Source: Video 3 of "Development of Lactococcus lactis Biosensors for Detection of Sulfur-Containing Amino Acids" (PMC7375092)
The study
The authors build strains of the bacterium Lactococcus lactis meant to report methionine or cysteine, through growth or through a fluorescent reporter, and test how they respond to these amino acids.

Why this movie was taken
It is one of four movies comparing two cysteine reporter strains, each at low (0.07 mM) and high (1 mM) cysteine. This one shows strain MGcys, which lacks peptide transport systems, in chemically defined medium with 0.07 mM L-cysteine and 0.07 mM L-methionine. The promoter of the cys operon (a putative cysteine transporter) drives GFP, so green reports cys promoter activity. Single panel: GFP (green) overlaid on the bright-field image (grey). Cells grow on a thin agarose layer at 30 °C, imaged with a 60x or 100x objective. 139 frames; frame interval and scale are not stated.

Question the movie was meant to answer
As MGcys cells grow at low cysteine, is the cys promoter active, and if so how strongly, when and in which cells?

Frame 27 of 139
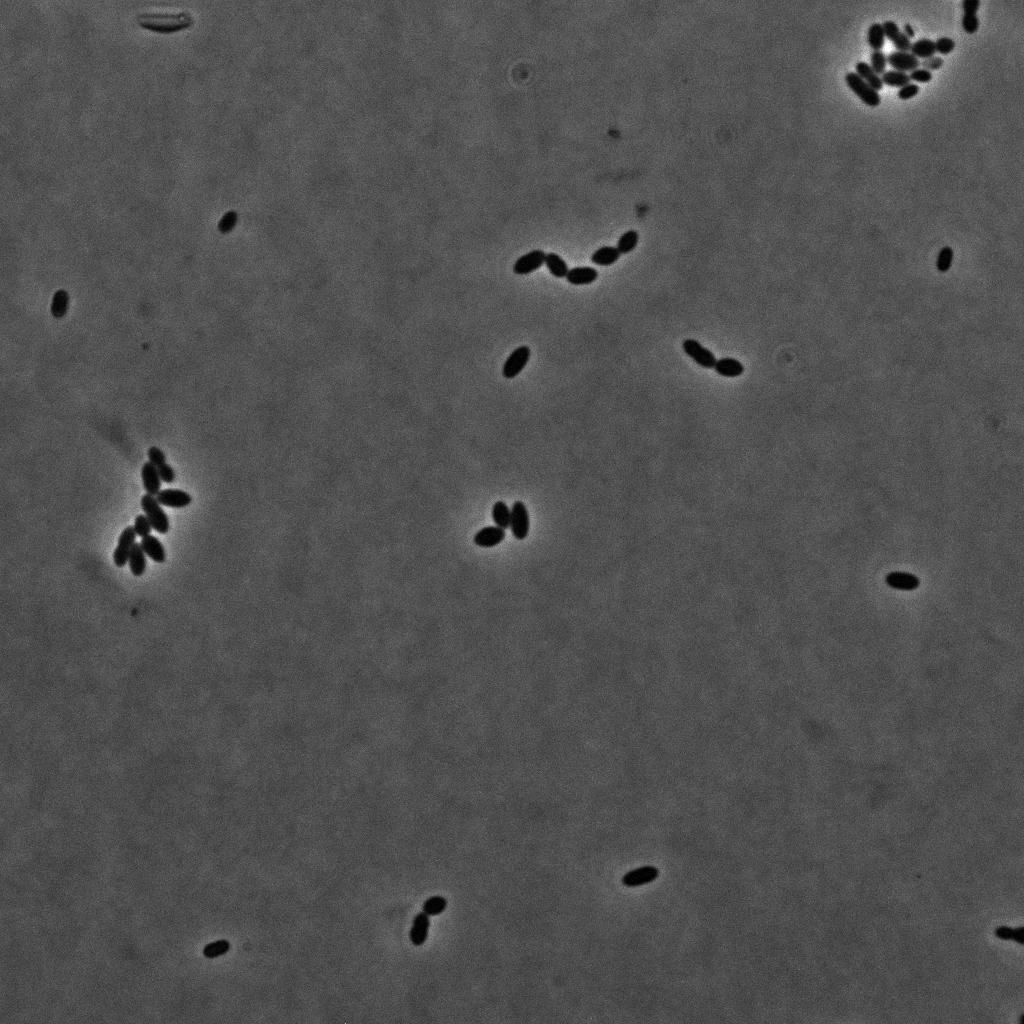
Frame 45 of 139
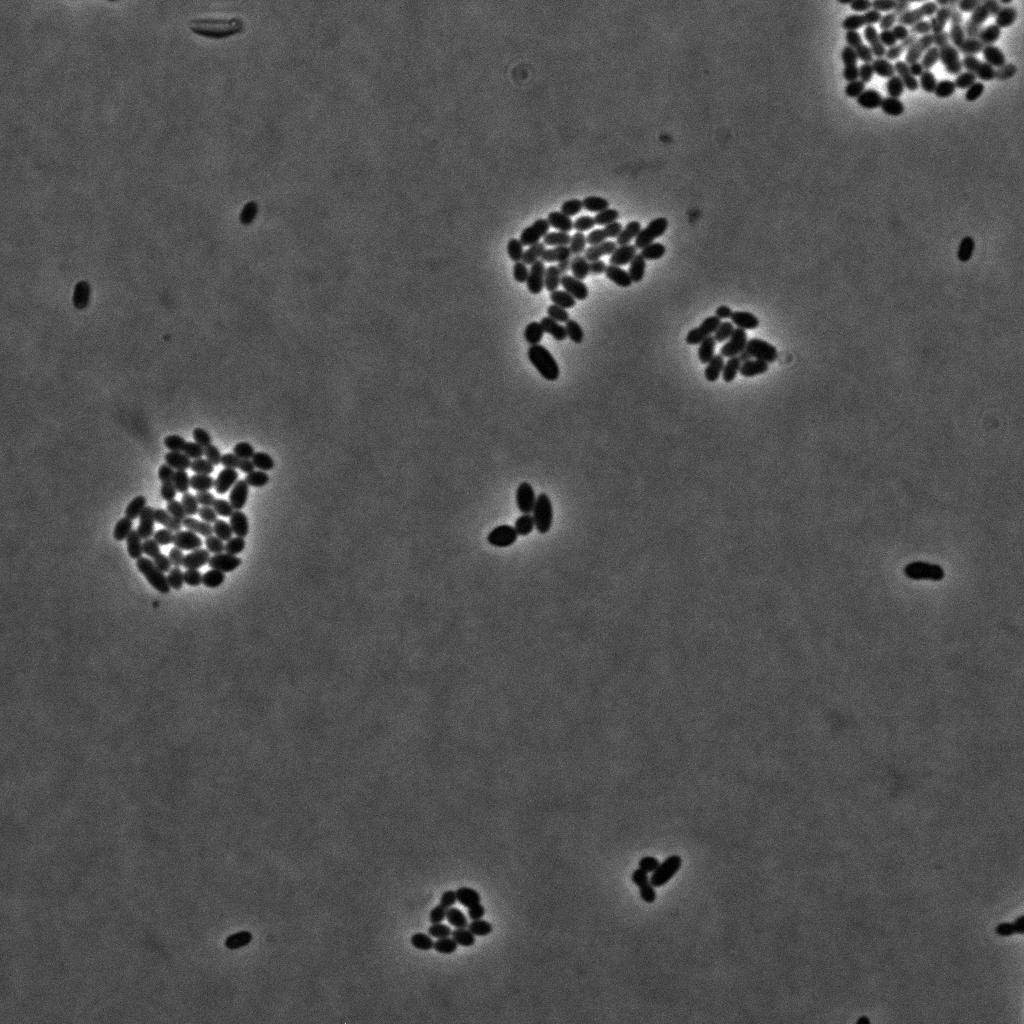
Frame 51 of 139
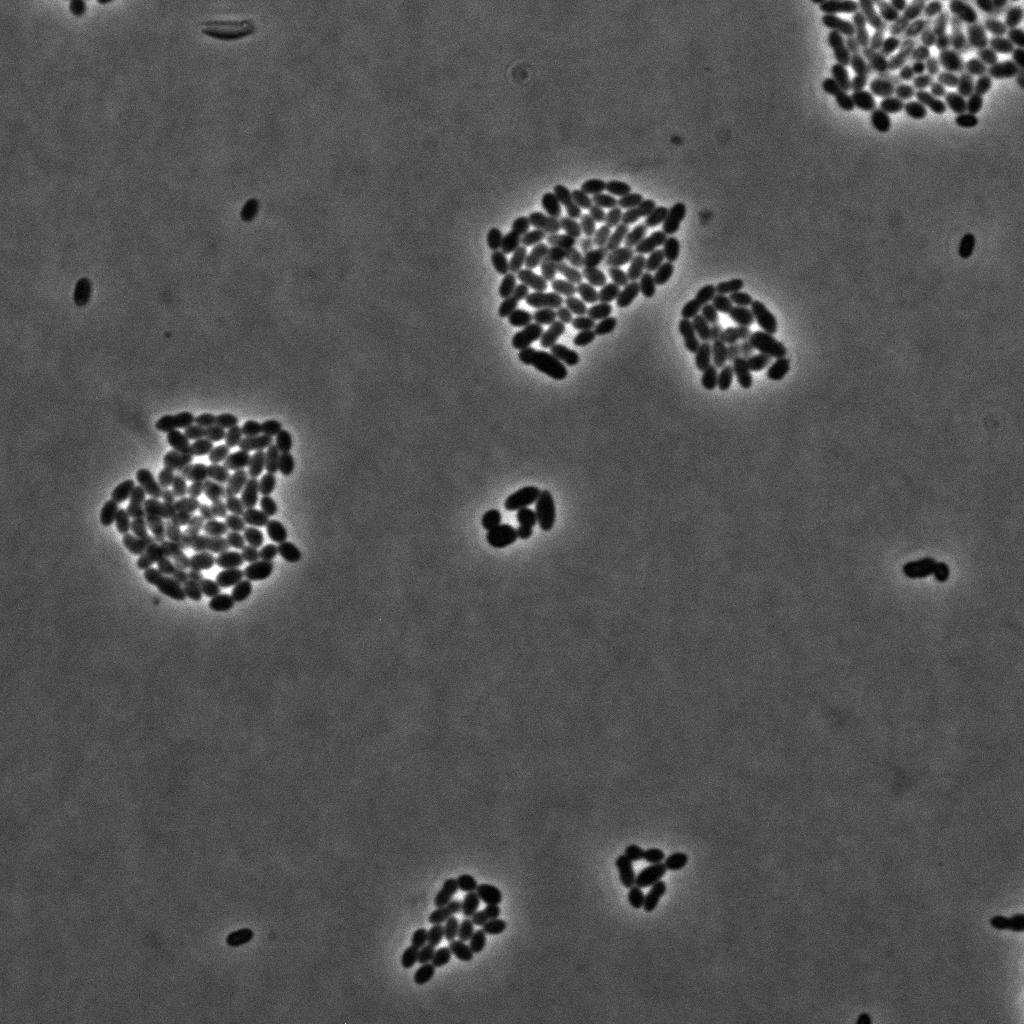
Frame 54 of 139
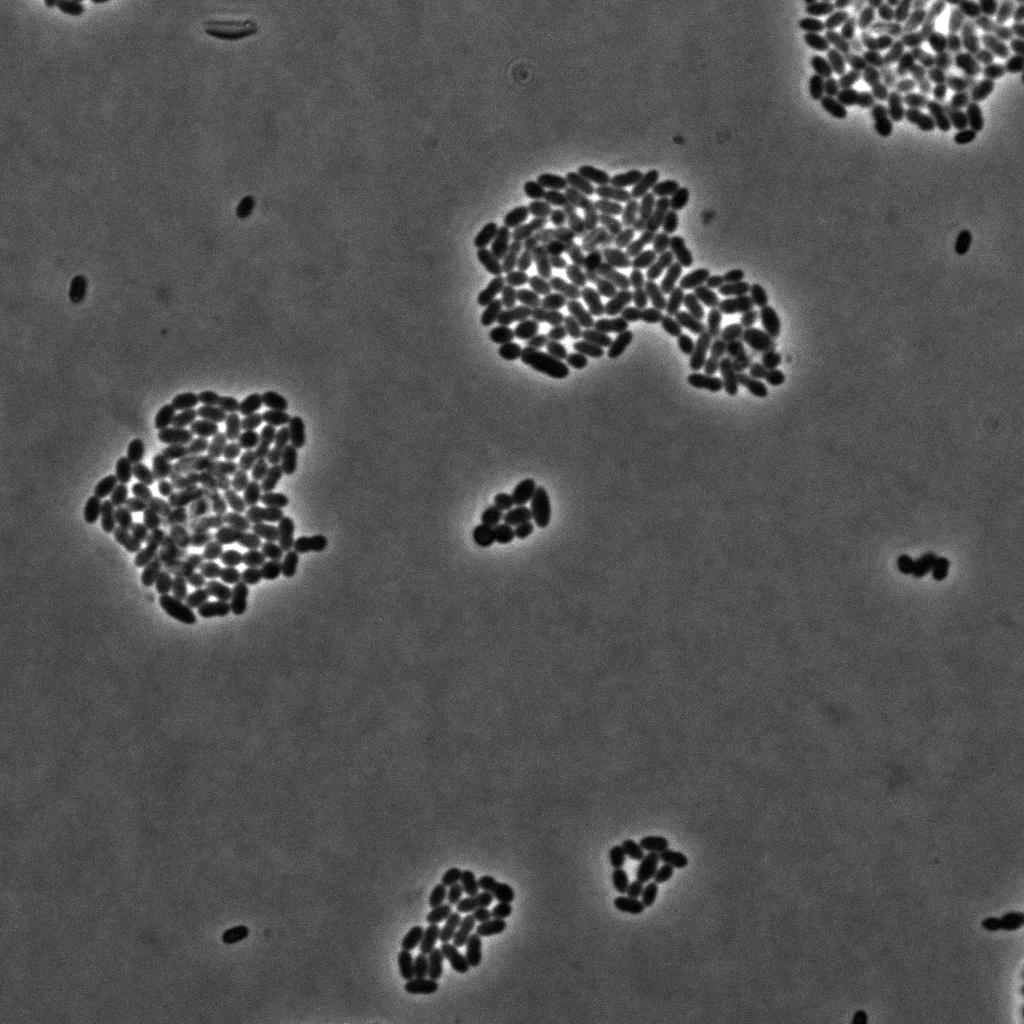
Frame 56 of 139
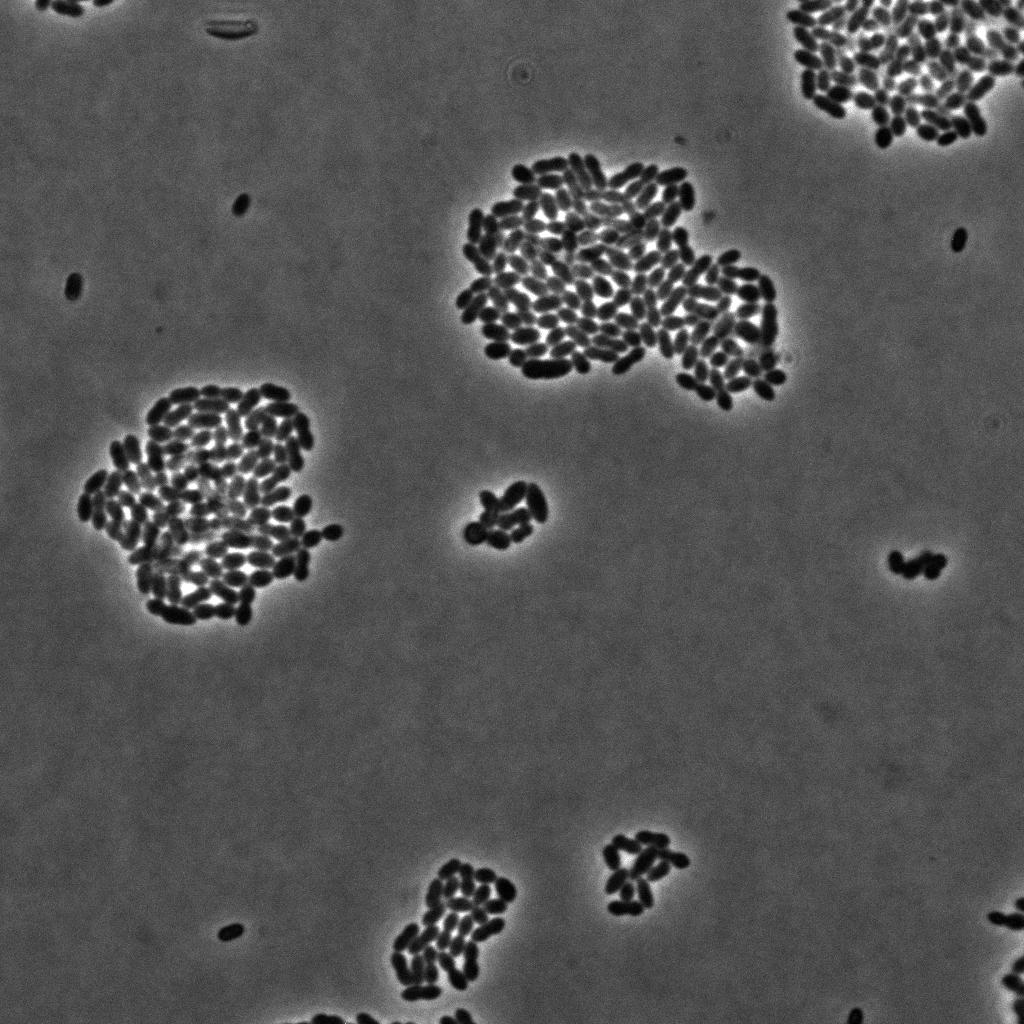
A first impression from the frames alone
Wide late-waking founders seem to grow out from one end, like a bud, leaving the old wide body intact. Seen: after a long lag these wide founders gain a narrower extension at one end (clearest in the cell below the central chain, frames 32-40, and in the lower single, frames 36-44). The extension becomes small cells that multiply while a wide body of nearly original size remains. Established: ovococci grow mainly from mid-cell, so narrow new wall should normally lie between two old wide halves and be shared by both daughters. Inference: the growth zone or septum may sit off-centre in these cells, or one half may be inert while the other restarts. It could mark stationary-phase wall that cannot be remodelled. The notes saw narrow daughters but did not treat the one-sidedness as the puzzle.

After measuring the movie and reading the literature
Slow-starting bacteria divide off-centre, near one end
In one movie, all four large late-starting Lactococcus cells examined made their first division nearer one end than the middle, releasing a smaller, narrower cell; only one of the four kept doing so from the same end, about five times, before splitting near its middle.

First, what is missing: nothing here marks wall, septum or FtsZ, so the cause is untested; a search for a hidden central septum found none, in interiors too dark to be decisive.

Lactococcus normally inserts wall at mid-cell and splits into two similar daughters. The first reader noticed that four large, late-starting founders seem to grow a bud. The pixels bear this out: in 4 of 4 the first constriction cuts off 23-32% of the area, and the small part is narrower (12.4 vs 17.6 px in the clearest). Tracking that was not told which cells to use found the same four. Three early doublet or chain divisions in the same field, measured alike, gave 0.40-0.46. In the three founders profiled, the wide pole stays put while length is added elsewhere.

"One-sided" holds for 1 of 4. The founder below the central chain releases about five small cells from one end (frames 33-52), then its wide body splits near the middle at 56-60. The other three also release a cell at the second end. The bodies also swell. So the off-centre septum is supported; a permanently inert half is not.

My leading reading (about 40%) is that these founders stopped late in a cycle with next-generation sites near the quarter positions, and that these restart before the middle. A back-calculation puts the growth zone at 0.71-0.75 of founder length in three cells, assuming symmetric insertion. One founder in the 1 mM movie of the same strain, with a central waist from the start, buds at both ends and then parts in the middle. A misplaced septum, as in pbp2b mutants, is nearly as likely (about 35%).

Several results speak against a general rule. Founders of the other strain, some longer, divided nearly equally in 5 of 5 automated cases (Video_2, 0.43-0.50). Unequal pairs also occur inside growing colonies here (5% tail at 0.26), where contacts confuse the measure. The nearest paper opened, PMC5965867, describes lateral rings and stepwise filament division but reports that daughters did not divide before the mother finished (22 cells), so my order would be an exception.

The source paper's searched text, Figures 2 and 3 and supplement do not mention it; Figure 3B is a later snapshot. Four searches found no matching report. What remains new is small: off-centre first division in four untreated founders of one movie, serial in one. Wall pulse labels with FtsZ imaging at lag exit would decide the cause.

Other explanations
1. Misplaced single septum in a one-unit cell, e.g. wall synthesis perturbed by starvation. For: unequal septa in L. lactis pbp2b mutants; bodies swell (A 15.7 to about 18 px, D 18.2 to about 20); no hidden septum seen. Against: similar positions (0.66-0.70) in the 3 profiled cells, a small sample. About 35%.
2. Inert half or wall that cannot be remodelled (first reader). For: wide pole unchanged during first extension (3 of 3). Against: 3 of 4 later release at the other end, A splits near its middle, bodies swell. As a permanent property about 5%; a temporary delay of one site is not excluded. Conserved old poles are also expected in any ovococcus (established knowledge).
3. Small pre-existing sister hidden at the pole. Against: constriction appears only after 6-10 px of elongation, and one sister cannot give serial release. About 10%.
4. Tilt, stacking or threshold artefact. Against: the small parts separate and multiply; controls read 0.40-0.46. Below 5%.
5. True polar growth. Not excluded without wall labels; published growth is equatorial. About 5%.

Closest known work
Nearest, opened: PMC5965867. Same: L. lactis, FtsZ median then lateral rings, long cells with several pre-placed sites resolved stepwise with growth at each division, unequal septa in pbp2b mutants. Different: drug-made filaments and mutants; in its example the median ring constricts first; daughters did not divide before the mother finished. What is left as new: off-centre first division in 4 untreated late-starting founders, and serial release from one end in 1 of them. I read passages, not its movies.
Abstracts only, not opened: PMC11481917 (pneumococcal DivIVA, septum splitting); PMC4931243 and PMC6386697 (MapZ and FtsZ ring placement in pneumococcus); PMC12706056 (E. coli division sites become asymmetric as nutrients run low; other organism, opposite transition).

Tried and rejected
Hidden septum at raised contrast: none seen, weak test. First cross-movie census printed nothing; the faster one worked on the main movie and Videos 1 and 2 but tracked no founders in Video_4. Width-asymmetry correlation weak (r = -0.24) and mixed with contacts and repeated frames. A hand crop in Video_1 drifted off the cell. The Video_2 founder viewed by hand splits with a waist near its middle, against a general rule. The upper trio member also seems to bud near its lower end at 52-54 but was not measured.

